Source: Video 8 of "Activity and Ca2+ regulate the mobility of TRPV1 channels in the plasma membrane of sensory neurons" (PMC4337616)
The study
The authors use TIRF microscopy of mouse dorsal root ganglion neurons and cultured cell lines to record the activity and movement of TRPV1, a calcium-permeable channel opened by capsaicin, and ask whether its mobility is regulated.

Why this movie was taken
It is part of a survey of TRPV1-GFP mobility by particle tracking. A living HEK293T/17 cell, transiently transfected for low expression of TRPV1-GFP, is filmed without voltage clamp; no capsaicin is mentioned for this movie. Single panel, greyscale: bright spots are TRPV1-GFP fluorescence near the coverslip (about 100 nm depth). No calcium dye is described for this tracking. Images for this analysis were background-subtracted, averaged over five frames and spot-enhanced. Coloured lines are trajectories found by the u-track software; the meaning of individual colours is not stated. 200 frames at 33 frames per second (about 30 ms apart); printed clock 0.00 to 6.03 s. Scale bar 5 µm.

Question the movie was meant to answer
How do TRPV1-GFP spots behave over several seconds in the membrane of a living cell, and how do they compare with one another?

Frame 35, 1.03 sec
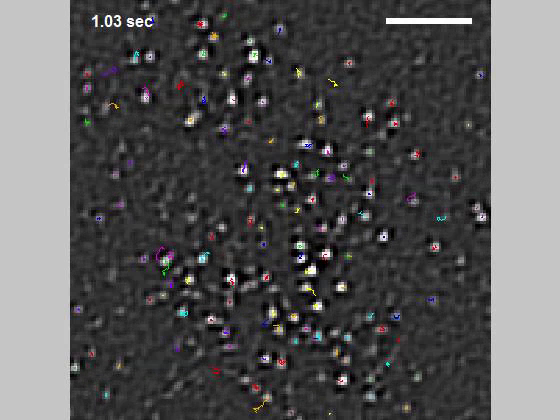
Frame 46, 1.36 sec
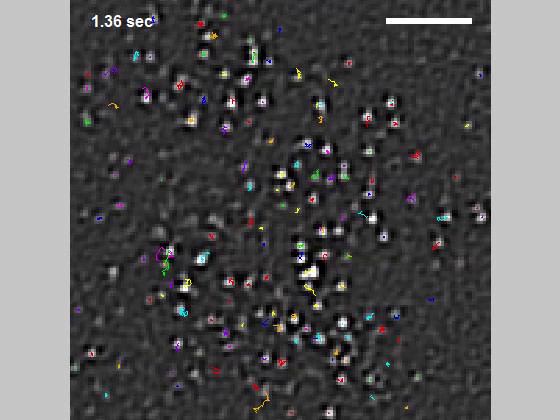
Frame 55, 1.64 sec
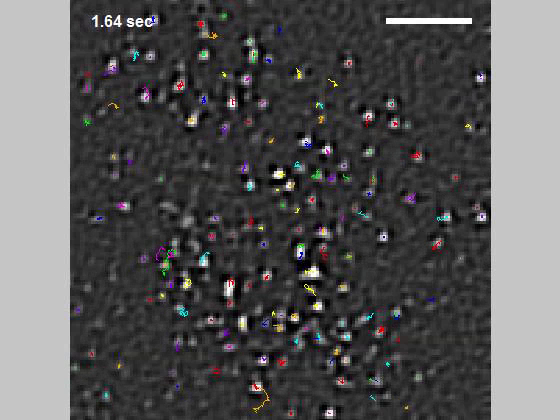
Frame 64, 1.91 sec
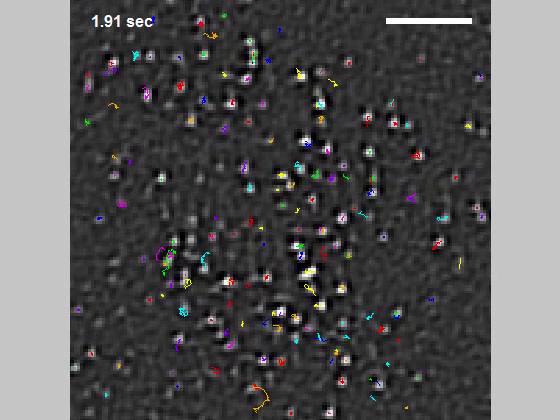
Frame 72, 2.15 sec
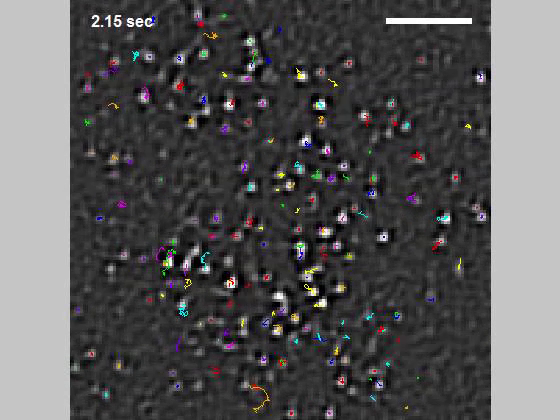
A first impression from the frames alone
Wandering tracks pile up in one elongated strip where streaks also recur. Seen: tracks left of centre build into a tangled, vertically elongated strip, while many upper TRPV1-GFP puncta keep compact tracks for the same six seconds. Hooked or curved streaks over about 1 µm form and vanish beside this strip near 1.70, 2.15 and 2.21 s. The notes treat the tangle and the streaks separately; their overlap is the new point. Inference: part of the mobile class may be TRPV1 in ER tubules or vesicles just under the membrane, not surface channels. Alternatively, channels diffuse along a corridor between cortical barriers. If the first is right, mobile and held could partly mean intracellular and surface. Crowding with linking errors could also create the tangle.

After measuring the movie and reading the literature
A patch of cell where channels wander more
In one filmed cell, about 15 tracked TRPV1 channel spots in a strip left of centre wandered roughly twice as fast as spots elsewhere, but brief streaks were not clearly commoner in that strip, and nothing in the movie shows whether the spots lie on the surface or just beneath it.

The tangle is real; its overlap with streaks is not established; and no test here can say whether the moving spots are on the surface or beneath it. All of this is one cell.

In this resting HEK cell the authors' own tracks fill 24.5% of a 4 x 7 um strip left of centre, against 12.6% of an equal upper box. Per detected spot the strip holds about twice the track of other regions. When I masked the drawn lines and tracked spots afresh, 15 strip tracks diffused at a median 0.068 um2/s, against 0.025 in the upper cell and 0.032 in the rest of the lower cell. A scan that lets chance choose its best window gave p about 0.007. In 23 density-matched synthetic movies with mobility shuffled among positions, none reached the real ratio of 2.15, though one reached 2.08. The result is sensitive to settings: strict linking gives p from 0.067 to 0.004, with wider linking the best raw window lies elsewhere, and isolated tracks fail at a lower spot threshold. The fast zone also extends above and left of the strip. I put a real regional difference in this cell at about 70%.

The streaks named by the reader are visible in grey pixels and measure 1.3-3 um. They do not belong to the strip: 19 of 197 events against 16 expected, and 1 of the 22 events with little overlay nearby. A cell-wide link between streaks and mobility looked strong at first, but it fades in clean events and early frames once overlay is taken into account, so I withdraw it.

Simulated diffusion with five-frame averaging produces 48-76 streak events, fewer than the 197 counted; much of the count sits beside drawn lines and cannot be trusted. In frames 11-40 there are still 37 against 8-19. One streak shortens into a compact spot as a moved-and-stopped spot would; the hook and a longer-lived streak do not fit that simply. Their nature is open.

ER or vesicles gain no support from brightness or flicker; a corridor gains none from direction of movement. Neither is excluded.

The paper prints the tracks in Fig 4A and reports heterogeneous mobility as histograms; Figs 4, 4-S1, 6 and 6-S1 contain no map. Regional differences in membrane-protein mobility are known (PMC8704140; PIEZO1 in PMC12820997). Two other movies were weak tests and gave no support. What is left is a modest single-cell case; overlay-free raw frames and a surface-only label would decide it.

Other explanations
1. ER tubules or vesicles beneath the membrane. For: curved streaks; one longer than the averaging window; more streaks than simulated diffusion gives, though overlay-contaminated. Against: strip spots are no brighter (63 v 59) and flicker no more (CV 0.20-0.24 v 0.21-0.22, p>=0.26); streaks are not enriched in the strip. No compartment marker. About 20%.
2. Corridor between cortical barriers. For: elongated tangle. Against: no clear direction of movement peculiar to the strip (mean log y/x MSD 0.36 +/- 0.23; upper cell 0.31 +/- 0.12); the fast zone is wider than the strip. About 10%; general looser cortex is untested.
3. Crowding and linking errors, or few-track sampling noise. For: nearer neighbours (1.20 v 1.62 um upper); strict linking weakens the effect; shuffled movies reach 2.08. Against: the denser central column is not as fast; correction for neighbour distance keeps 1.7x in the main setting, 1.3-2.5x in others; 0 of 23 synthetic runs as extreme. About 30% for the mobility difference.
4. Overlay residue creating streaks and their link with mobility. For: 175 of 197 events have at least 5% overlay nearby; D correlates with overlay per spot (rho 0.31); the link fades in clean events. Against: the visually checked streaks at frames 1, 56-60 and 72-75 are greyscale. Likely the main reason for the cell-wide correlation.
5. Drift, focus or bleaching. Shift at most 0.15 display px; bleaching cell-wide. Rejected.

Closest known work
Nearest: PMC8704140 (opened, passages): TIRF single-molecule maps of local diffusion with quadrat tests; some cell types show slower membrane regions, others do not. Same kind of finding, other membrane proteins.
PMC12820997 (opened, passages): PIEZO1 puncta mobile in some regions of a cell and nearly still in others.
PMC4357434 (opened, passages): TRPV1-YFP has caveolin-bound, microtubule-guided and free pools; ensemble analysis, no map of one cell in the passages read.
PMC4758037 (abstract only): TRPV1 on vesicles in sensory neurons.
Left as new: a regional difference for TRPV1-GFP in one HEK cell, on about 15 fast-zone tracks.

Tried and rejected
First streak detector missed the visible frame 73 streak; its counts (7 of 38 in strip) are not used. Checks returned nothing. Video 6 clustering (Moran 0.31) vanished after masking printed text. First synthetic null (0.80-1.28) was too sparse (44 v 65 spots per frame) and is superseded; a check was sparser still. The cell-wide streak-mobility correlation (rho 0.33, 0 of 183 shifts; cross-half 0.33 and 0.21; outside the box 0.31) is withdrawn because it falls to 0.13 in low-overlay events and to 0.07-0.08 in early frames after overlay correction. Motion blur as the general account of streaks was lowered after simulation. Spatial clustering of D (Moran) was significant in three settings but not at the highest threshold (p=0.07).

